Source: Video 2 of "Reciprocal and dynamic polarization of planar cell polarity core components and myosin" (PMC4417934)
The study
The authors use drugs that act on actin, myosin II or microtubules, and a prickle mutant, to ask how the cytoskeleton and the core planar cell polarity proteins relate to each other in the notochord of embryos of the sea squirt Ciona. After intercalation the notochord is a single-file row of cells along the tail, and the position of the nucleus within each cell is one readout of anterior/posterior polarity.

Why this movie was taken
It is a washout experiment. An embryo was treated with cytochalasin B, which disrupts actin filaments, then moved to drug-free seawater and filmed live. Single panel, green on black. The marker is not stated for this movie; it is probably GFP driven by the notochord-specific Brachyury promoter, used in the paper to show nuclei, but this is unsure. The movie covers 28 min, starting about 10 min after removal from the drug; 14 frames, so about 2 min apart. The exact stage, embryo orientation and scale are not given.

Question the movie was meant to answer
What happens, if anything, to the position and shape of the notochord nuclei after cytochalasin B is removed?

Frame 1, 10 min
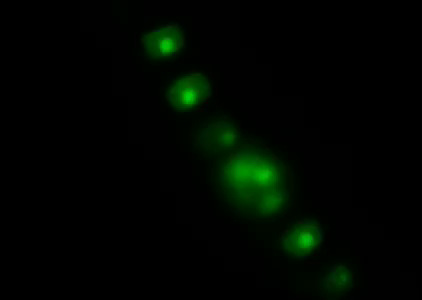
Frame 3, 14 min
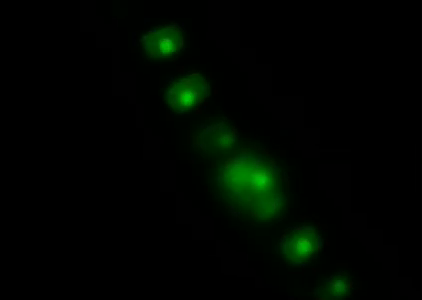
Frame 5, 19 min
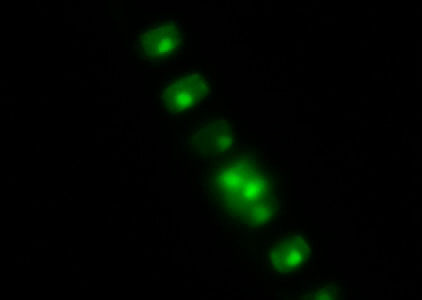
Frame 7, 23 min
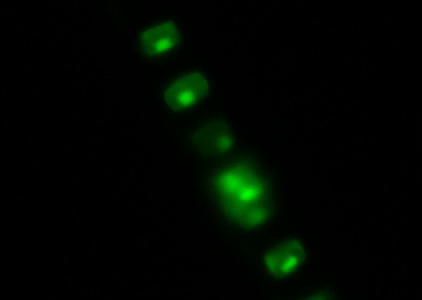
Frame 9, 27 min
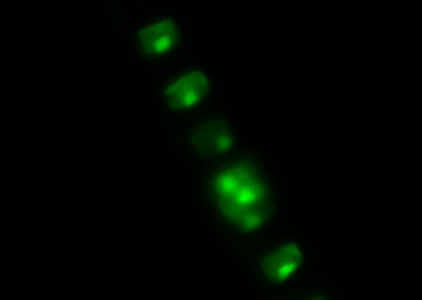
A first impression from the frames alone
Nuclei on both sides of the unlabelled stretches shift or flatten toward the same row end after washout. Seen: the three clearest nuclei end closer to the same end of their cells than at 10 min, and the brightest middle nucleus lies flat across the row. Known: notochord nuclear position is normally aligned by planar polarity proteins. Inference: directional information survived actin disruption or returned within tens of minutes, while the ability to move the nucleus was what the drug removed. A simpler reading is that the slight bias already present at 10 min was amplified without any fresh polarity cue.

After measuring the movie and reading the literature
Nuclei return to cell rear after drug washout
In one sea squirt embryo, after an actin-disrupting drug is washed out, the nuclei of all three clearly measurable notochord cells move toward the same end of their cells and flatten there, as the original paper already reports.

The notochord of a Ciona tailbud embryo is a single row of cells whose nuclei normally sit against the posterior membrane. The first reader saw nuclei on both sides of the unlabelled stretches shift or flatten toward the same row end after cytochalasin B is removed.

The movie cannot test the cause: it has no anterior marker, no polarity protein, no embryo kept in drug and only one embryo. The movement itself is confirmed in 3 of 3 clearly separable cells. From first to last frame their nuclei go from 0.64, 0.65 and 0.59 of cell length to 0.77, 0.86 and 0.79, all toward the lower-right end, and become elongated across the row. The sign holds in all 18 combinations of threshold, axis and blur. The bright middle nucleus visibly flattens, but its cell edge is unclear, so it is not counted.

Some measurements weaken the picture. The dim third cell rises from 0.76 to 0.88 and falls back to 0.83. A refocus at frames 4 to 5 coincides with about half of the shift in the second-to-last cell. The second cell moves mainly after the refocus, so focus does not explain the whole. In the drug-addition movie the one cell that could be measured goes the opposite way, from 0.31 to 0.40, toward the middle.

The interpretation is partly supported. Retained directional information is the authors' own conclusion, from other embryos: anterior myosin light chain largely persists in the drug while Prickle and Strabismus are lost, Prickle recovers in 13 of 18 cells, blebbistatin reduces that recovery, and nuclei return in nocodazole. Against a simple myosin cue, myosin polarity is itself reduced in late-stage treatment, and latrunculin washout fails although myosin localization persisted. The claim that only the ability to move was removed is too narrow, because Prickle and Strabismus polarity is lost too. Nor can the movie separate a retained cue from amplified residual bias, since the nuclei start off-centre.

None of the main finding is new. The Video 2 legend states movement to the posterior poles, the text states return and flattening, and Figure 6A shows it. All eight figures were opened; the rest show normal, drug-treated or mutant cells and the nocodazole recovery. The nearest other paper opened follows actin rings rather than nuclei. What is left is a three-cell time course suggesting that neighbours recover at different times, which is only a note. The finding is real, expected and already published with the movie.

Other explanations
(1) Residual bias amplified with no fresh cue. For: all 3 clear nuclei start at 0.59-0.65, not centred. Against: it does not explain recovery of Pk from 1 of 33 cells. Not excluded for the nuclei; about 25-30%, and it overlaps with retained actomyosin polarity. (2) Refocus, roll or drift of the embryo. For: the frame 4-5 step, about half of the shift in one cell. Against: positions are inside each cell, 3 of 3 cells keep the sign under 18 settings and after extra blur, and the second cell moves mainly after the refocus; under 5% as the whole effect, but likely part of one cell's step. (3) Passive pressing as cells become more angular (seen). It would need an asymmetry to give one direction; about 10% as sole cause, untested. (4) Polarity re-read from neighbours: a review says ablating the posterior neighbour removes posterior nuclei. Untested here, since unlabelled stretches are mosaic non-expressing cells, not gaps.

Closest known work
Nearest: PMC4417934, the source paper (opened): same movie, same result, same interpretation; what is left as new is only a per-cell time course in three cells. PMC4612727 (opened): posterior nuclei and prickle dependence; blebbistatin-shifted actin rings return after a 60 min wash; differs in following rings, not nuclei. PMC4892338 (opened): review, posterior nuclei PCP dependent, cites the source. PMC7661463 (opened): review, neighbour ablation, mechanism unclear. PMC4190077 (Kourakis 2014) could not be opened.

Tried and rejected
First segmentation leaked around nuclei and was replaced. A gradient edge finder on Video 1 picked inner features and gave 0.65-0.71; replaced by a half-plateau edge giving 0.31-0.40. A kymograph of Video 1 shows membranes drifting with nuclei in several cells, so those cells were not counted for or against. Matching Figure 6A to a movie cell is suggestive only. The dim third cell was dropped from the count because its shift partly reverses. Searches found no closer report of nuclear return after washout.

